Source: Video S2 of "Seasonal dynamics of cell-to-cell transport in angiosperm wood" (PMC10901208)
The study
The authors load fluorescent dyes into ash, maple and poplar stems or branches and study how dyes enter and are distributed among the living cells of wood (xylem parenchyma cells), across seasons and with an endocytosis inhibitor.

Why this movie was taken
It is the poplar (Populus tremula × tremuloides) example of a fluorescence recovery after photobleaching (FRAP) test; Video S1 is the ash one. A living transverse stem section was incubated with FM 4-64FX (red), a lipophilic dye that labels membranes, for 15 min and washed. No genetic marker is used. Imaging is confocal with 561 nm excitation. The protocol takes a baseline scan, bleaches one whole target cell with a 405 nm laser at full power for 30 s, then takes repeated scans of one plane. In the paper's figure the target cell is outlined in white, an unbleached reference cell in green and a background region in blue. The file opens with a title card. Frame interval and scale are not stated.

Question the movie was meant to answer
After the dye in one xylem parenchyma cell is bleached, what happens to the fluorescence in that cell and in its neighbours over time?

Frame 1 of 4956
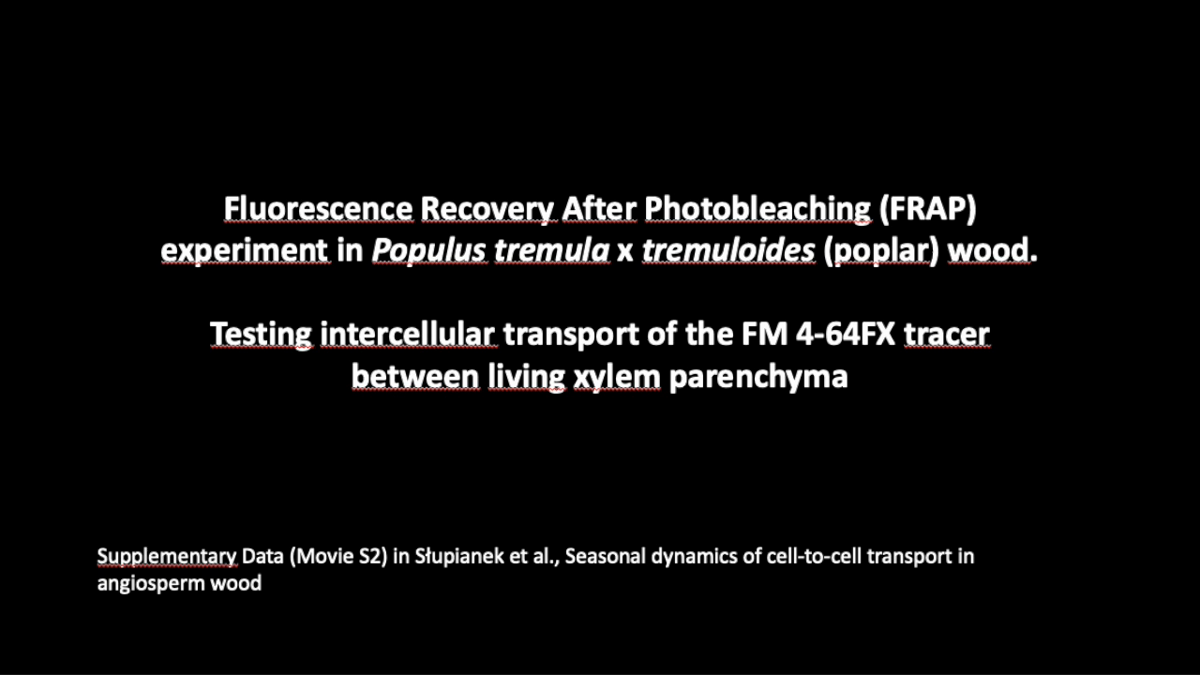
Living parenchyma cells form a connected network through poplar wood, among vessels and fibres that are mostly dead once mature. Ray and axial parenchyma store starch and lipids, exchange water and solutes with vessels through pits, and pass material to each other through plasmodesmata, the membrane-lined channels crossing the pits in their shared lignified walls. A plasmodesma offers several routes: the cytoplasmic sleeve for small soluble molecules, and the continuous plasma membrane and the desmotubule, a strand of endoplasmic reticulum, for lipids.

FM 4-64FX inserts into the outer leaflet of the plasma membrane and, in other plant cells, enters by endocytosis, reaching endosomes and later the vacuolar membrane. Bleaching a whole cell destroys its fluorescent pool, so any sustained return needs intact dye from outside: from neighbours, probably along plasmodesmal membranes, or from dye remaining in walls and taken up again. Loss in an adjacent cell matching the target's gain would favour the first, provided the unbleached reference cell controls for scan bleaching and focus drift.

No cell is visible yet; the title card only states that transport of the tracer between living xylem parenchyma is being tested. The tissue's viability, dye loading and baseline therefore remain unknown.

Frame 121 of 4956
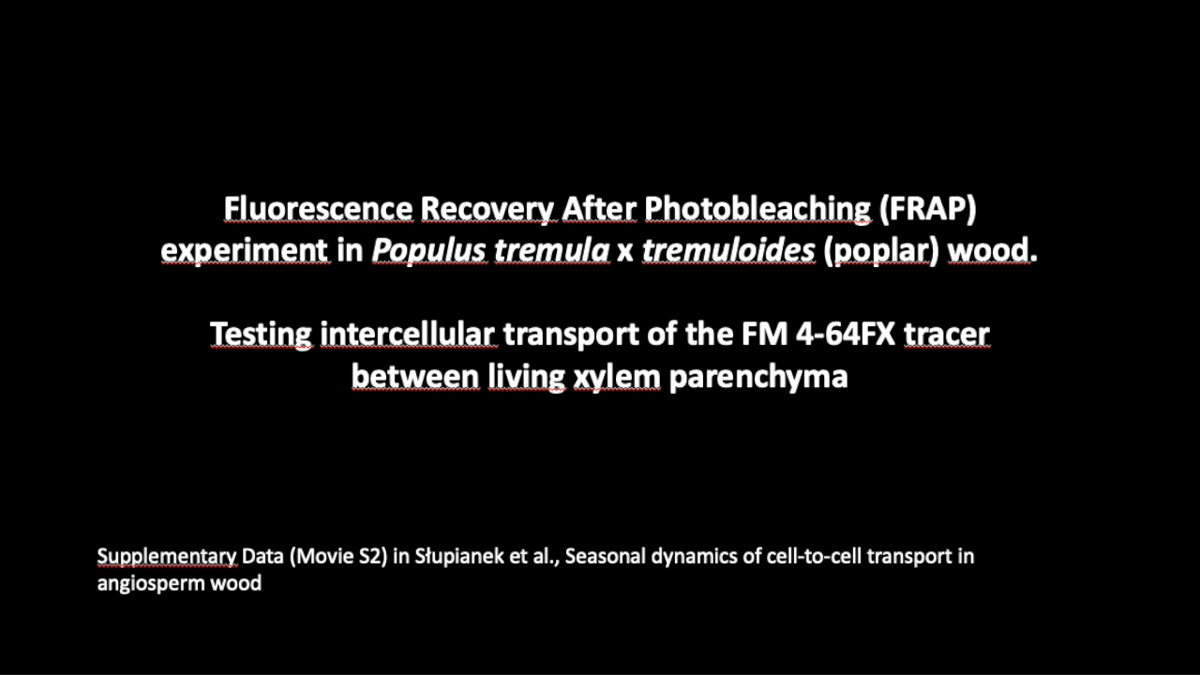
The parenchyma cells have still not been shown: the title card is unchanged, so this interval gives no evidence about dye loading, bleaching or recovery, and none of the elapsed frames count as time in the tissue's response. The first view of the section will matter most for where FM 4-64FX sits before the bleach. After only 15 min of loading plus a wash, a thin peripheral outline would suggest dye mostly in the plasma membrane, though lignified walls can also hold dye or fluoresce themselves; signal in strands or spots inside the cell would suggest that some has already been internalised. That starting distribution probably sets which pool can refill the bleached cell, and how quickly.

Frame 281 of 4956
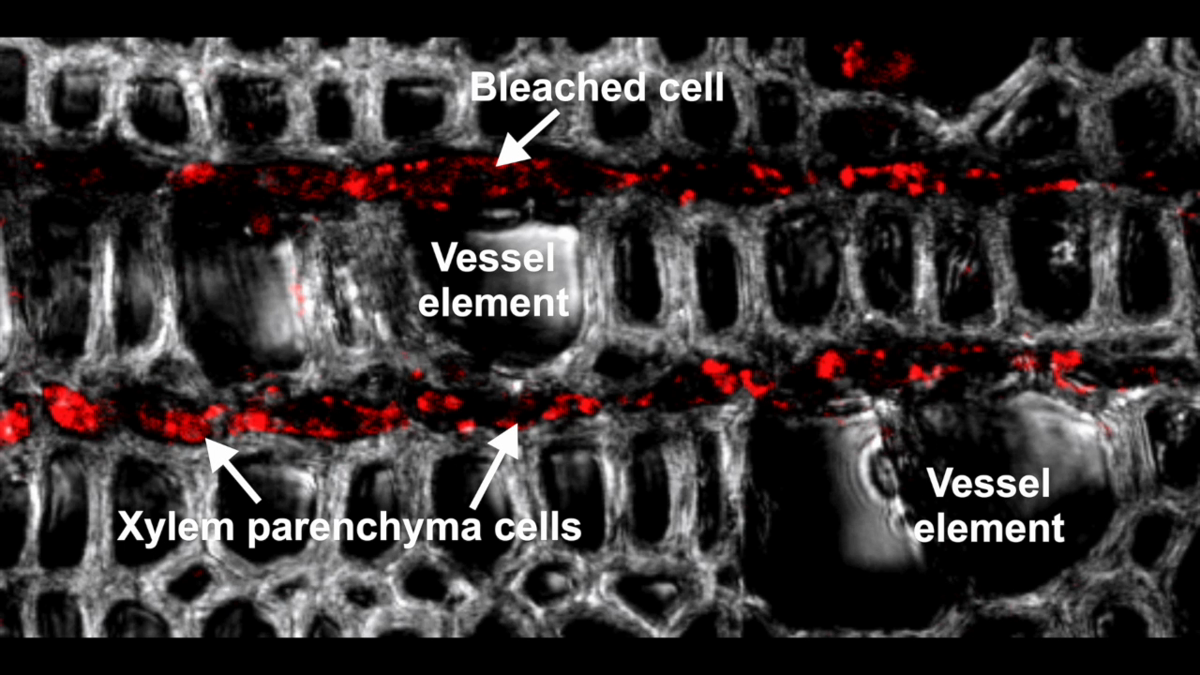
FM 4-64FX is concentrated in the living ray parenchyma, which crosses the wood as two files of elongated cells, while the lumens of the vessel elements and surrounding fibres hold almost none. That fits a dye needing membranes, with dead conduits having lost theirs. Inside the ray cells it forms clumps, spots and strands around dark spaces rather than a thin continuous outline. Much of it has therefore probably been internalised, perhaps into endosomes and other membranes packed around vacuoles or starch grains, although autofluorescent contents or dye sticking to lipid bodies could contribute.

The target cell lies beside a vessel element, so it may be a contact cell, exchanging solutes with it through pits. It still carries patchy dye and is continuous with stained cells at both ends, possible donors after bleaching. The labelled view is a still, so its constancy says nothing about dye mobility; it probably shows the pre-bleach state.

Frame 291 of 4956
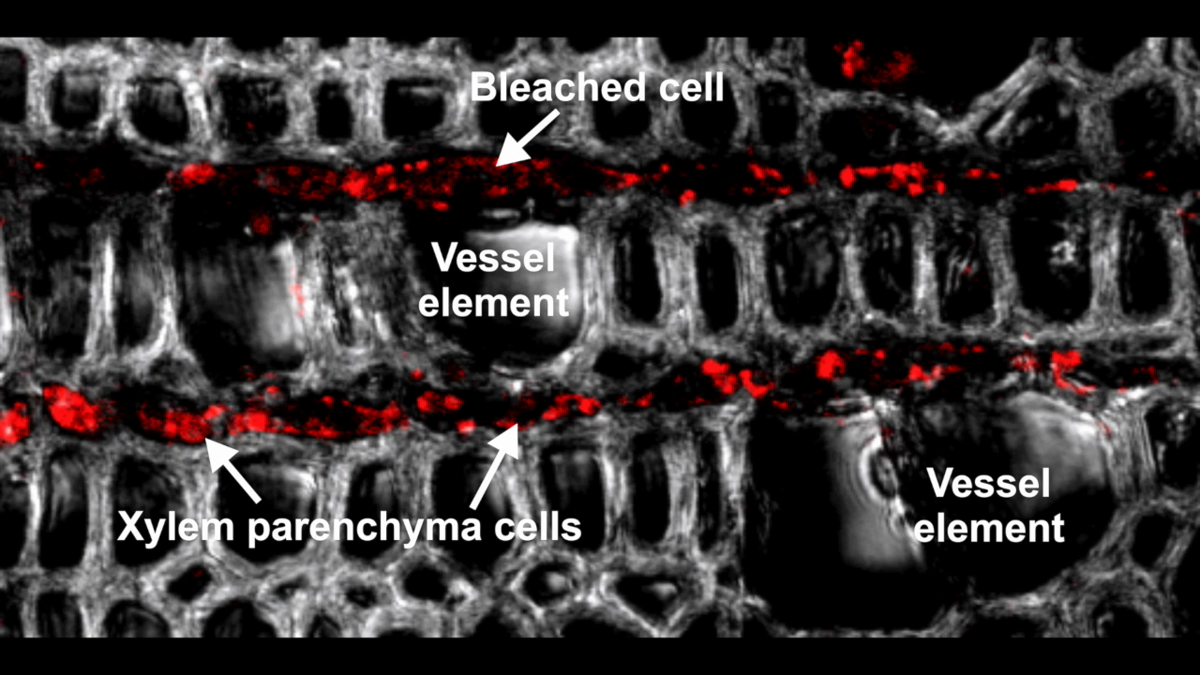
The ray parenchyma cells show no change: every FM 4-64FX clump and strand in the target cell, its end-to-end neighbours and the second ray stays in place at the same strength. Because this is still the labelled still image, the constancy cannot tell us whether the dye-bearing membranes are mobile, and no bleaching or recovery has begun.

The dye is not strictly confined to the two rays. A few weak spots lie along the wall of an unlabelled wide conduit near the target, and a separate stained patch sits above the upper ray. These could be fragments of parenchyma lying partly in the plane, or dye held by wall or pit material. If the wall does hold dye, it would be a small source outside the cells that could refill the target without any transfer between cells.

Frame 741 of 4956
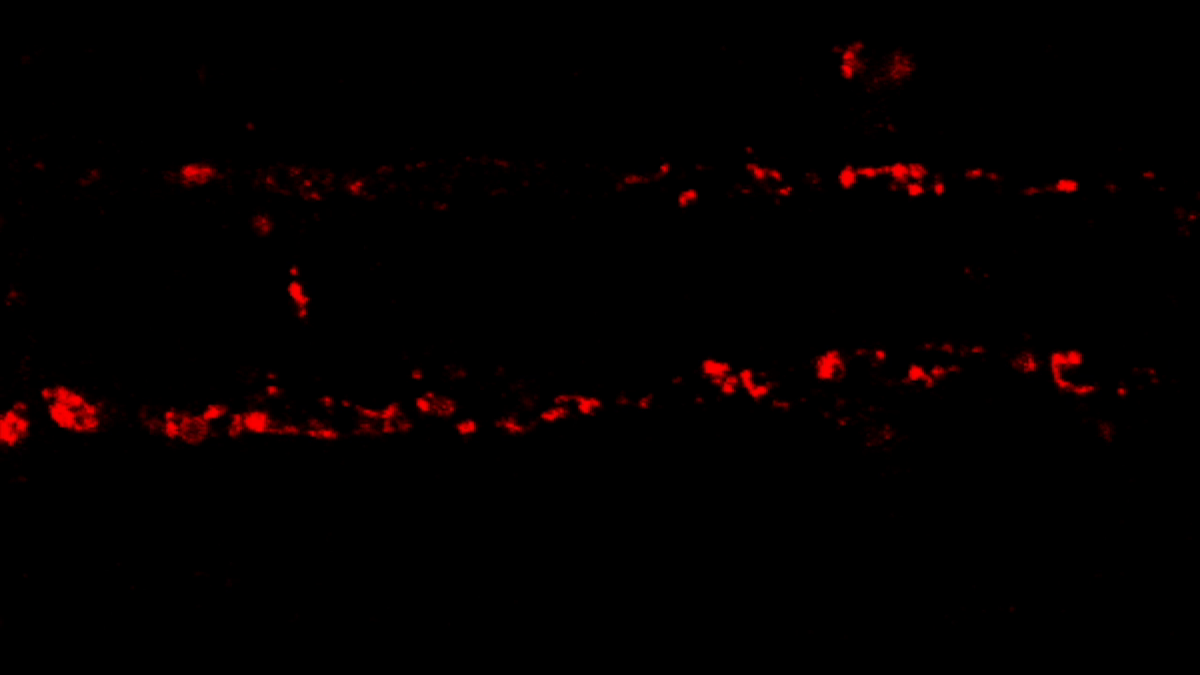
The target ray cell is emptied of FM 4-64FX fluorescence and at once begins a slow return. The first scan after the labelled view still shows it filled with dye. Within the next few frames, across the cut where the bleach must lie, its mean signal falls to about 11% of that level, while the second ray keeps about 97%. Such a local loss is photobleaching. Dimmer patches at one end of the target drop by about a quarter, so they probably lie in a grazed end or in the adjoining cell.

The cell then climbs steadily to about 15% by the end of the interval, more than scan-to-scan noise, with faint specks emerging over its whole length. Intact dye is probably reaching it already, though some bleached dye returning from a reversible dark state could look the same.

Stained cells in both rays dim by only a few per cent and keep their positions, so a focus shift is an unlikely cause. The spots on the conduit wall, faint under the transmitted-light image, are strong in fluorescence alone, so a source outside the ray deserves weight.

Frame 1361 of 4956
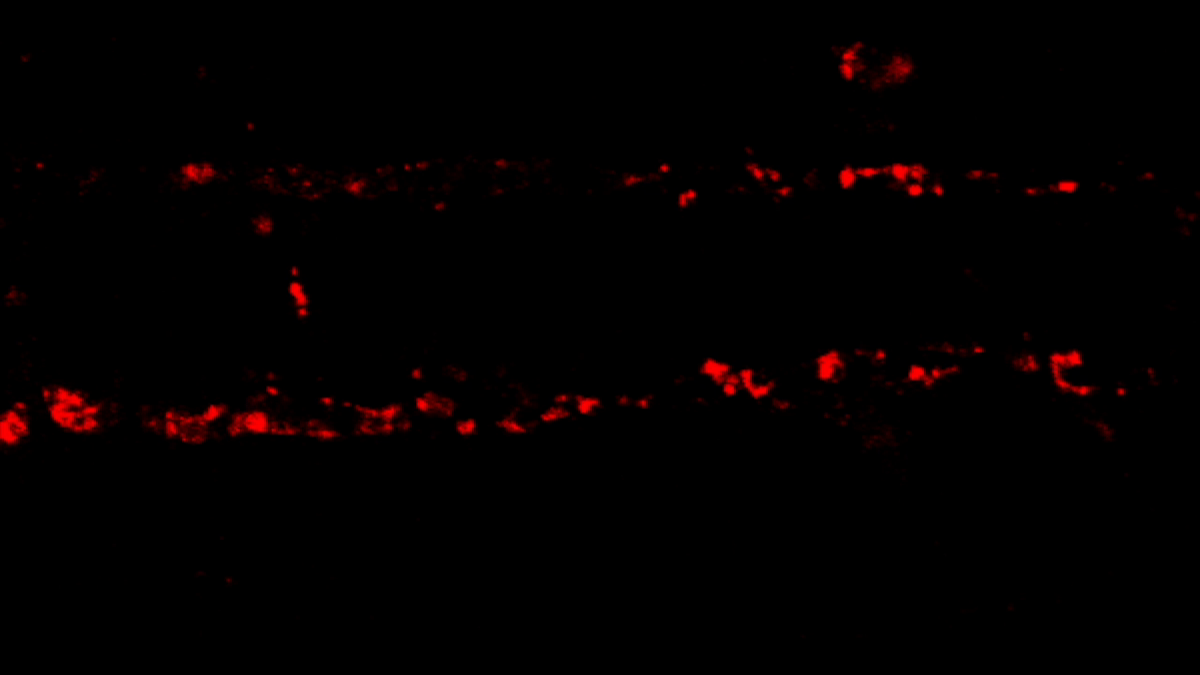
The bleached target cell steadily regains FM 4-64FX, its mean signal rising from about 15% to 23% of the pre-bleach level. The rise runs through the whole interval and exceeds the variation between scans. It shows first as points along the cell edge away from the vessel and as a clump brightening at one end, with fainter specks between. Both ends and the middle gain together and no front advances along the cell. If dye is entering from neighbours, its passage into the cell is therefore probably the slow step, with spread inside the cell quicker.

The possible donors lose signal over the same scans. The stretch of the same ray beyond the far end drops from about 92% to 80% of its pre-bleach level, but the second ray also drops from 93% to 86%, and the conduit-wall deposit from 90% to 82%. Since separate structures fade alongside the neighbours, scan bleaching explains much of the loss, and donation cannot yet be told apart from it. The brightest clumps are saturated, so their losses are underestimated.

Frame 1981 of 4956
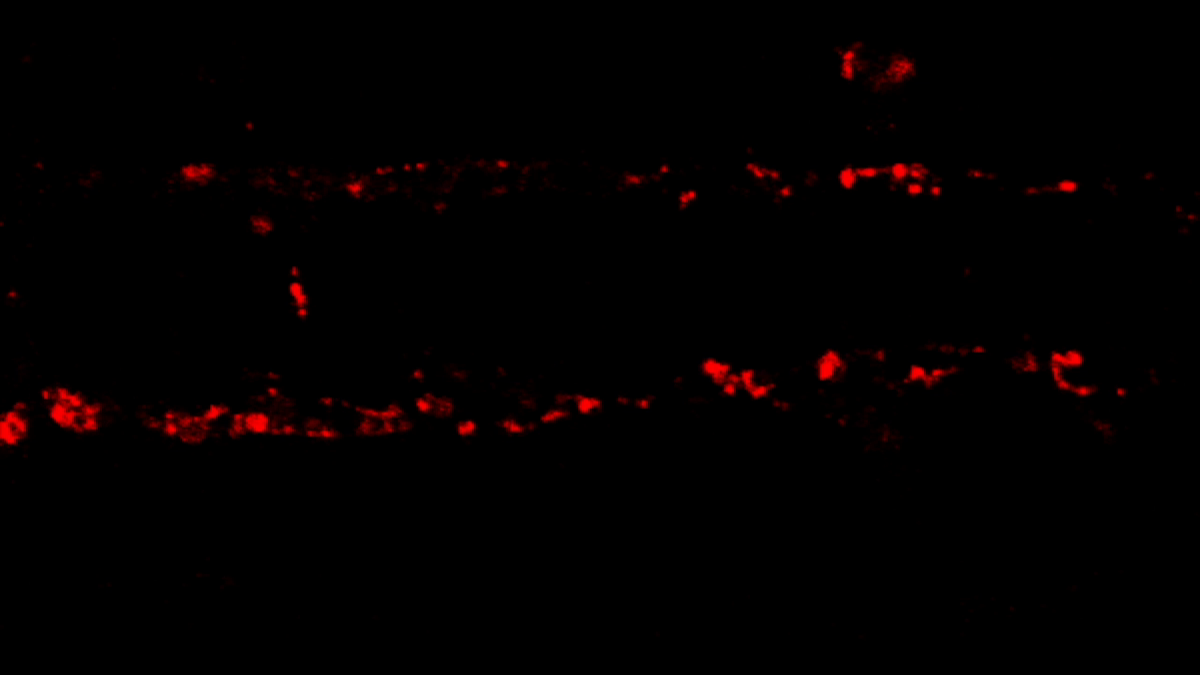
The bleached ray cell keeps refilling with FM 4-64FX at an undiminished rate, from about 23% to 30% of its pre-bleach signal. The row of points along its edge becomes distinct and fainter specks fill in between, in an arrangement that increasingly resembles the pre-bleach one. Dye is therefore returning to the same stationary compartments that held it before, probably organelles or membrane held against the wall and vacuole, rather than to newly formed, travelling endosomes. Recovery in place of reversibly bleached dye would give the same pattern, so the match in position does not prove entry from outside.

Outside the target, signal continues to fall: the nearby stretch of the same ray from about 80% to 70%, the second ray from 86% to 80%, and the conduit-wall deposit from 82% to 75%. Fading this widespread fits bleaching by the repeated scans. It also acts on dye arriving in the target, so the measured rise understates what is returning.

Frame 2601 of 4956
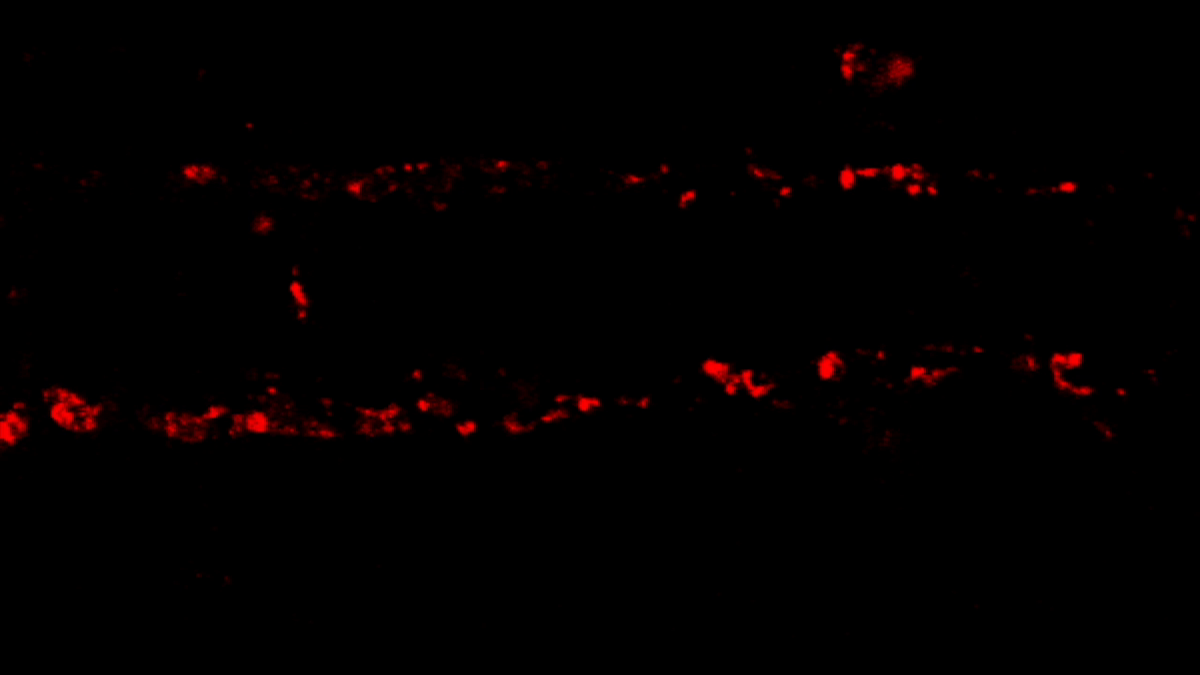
The bleached ray cell continues to regain FM 4-64FX, rising from about 30% to 37% of its pre-bleach signal. The points along its edge brighten, and specks across the cell, including on the side facing the vessel, become clearer. They still appear along the whole cell rather than advancing from one stained end. A mobile pool is probably reaching membranes at many sites, either after crossing from neighbours and mixing inside the cell or by uptake of dye held in the walls. Dye moving into the plane from less bleached parts of the same cell could look the same.

The second ray falls from about 80% to 73% and the conduit-wall deposit from 75% to 70%, so a general rise in signal cannot explain the gain. The stretch of the same ray just beyond the target's far end loses more, from about 70% to 54%. That is what a donor should do, but some other weakly stained parts of the tissue fade as steeply, so the source stays unresolved.

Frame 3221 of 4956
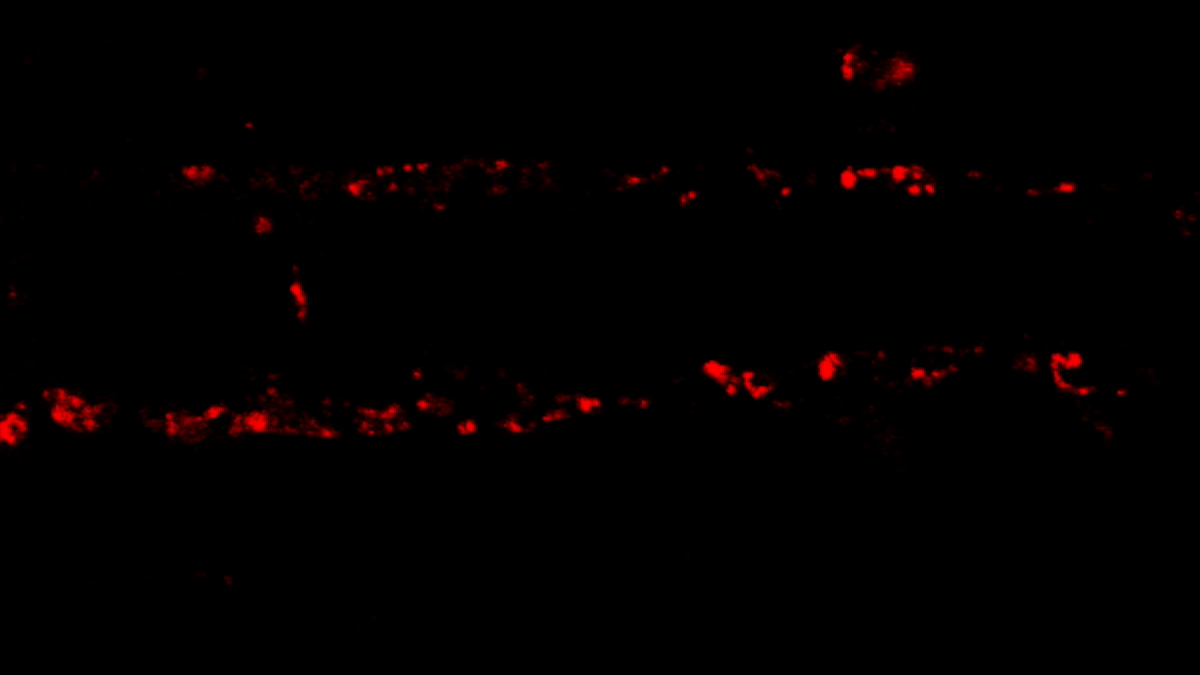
The bleached ray cell goes on gaining FM 4-64FX, but at about half its earlier rate, from about 37% to 40% of the pre-bleach signal. The edge points and the specks between them persist and strengthen slightly beneath their scan-to-scan flicker. Entry may be slowing as the easily exchanged dye nears balance with its source, or bleaching during scanning may now remove a larger share of what arrives.

The second possibility is supported outside the target, where the second ray falls from about 73% to 65% and the conduit-wall deposit from 70% to 62%. The nearby stretch of the same ray also drops, from 54% to 46%. Because the fading is shared, the target is rising against a falling background, and relative to the other ray its recovery has slowed less than it appears. The large clumps keep their positions, again suggesting that the dye sits in stationary membranes or deposits even where some of it exchanges.

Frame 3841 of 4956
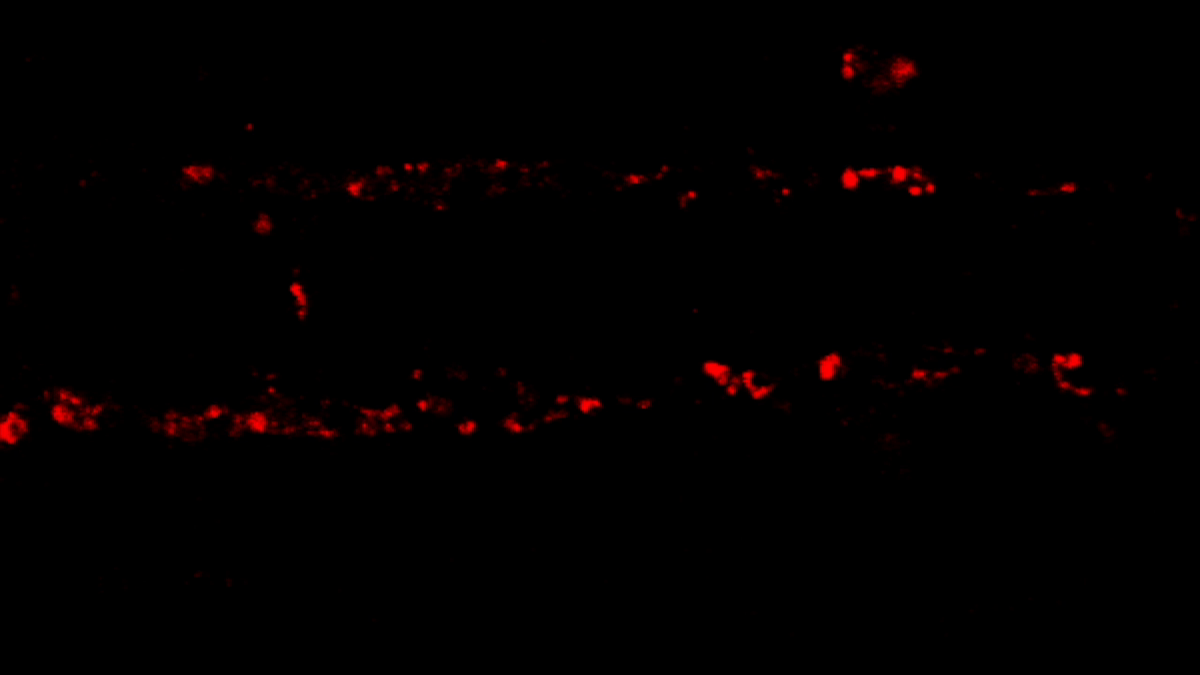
The bleached ray cell gains only slightly over this interval, from about 40% to 42% of its pre-bleach FM 4-64FX signal, and its specks stay where they were. The stained cells do not hold steady: the second ray drops from about 65% to 58%, and the nearby stretch of the same ray from 46% to 35%. A target that rises at all while everything around it fades is still being refilled relative to its neighbours, provided the fading is bleaching by the scans.

The lasting positions say something about the compartments themselves. In many active plant cells, endosomes are carried along actin by myosin, yet no spot here can be followed travelling through a ray cell. Most of the dye is therefore probably in membranes crowded against vacuoles, plastids or the wall, or in deposits. Since the target's spots refill without moving, dye probably reaches them through surrounding membranes or through carriers too small or fast to follow in these scans.

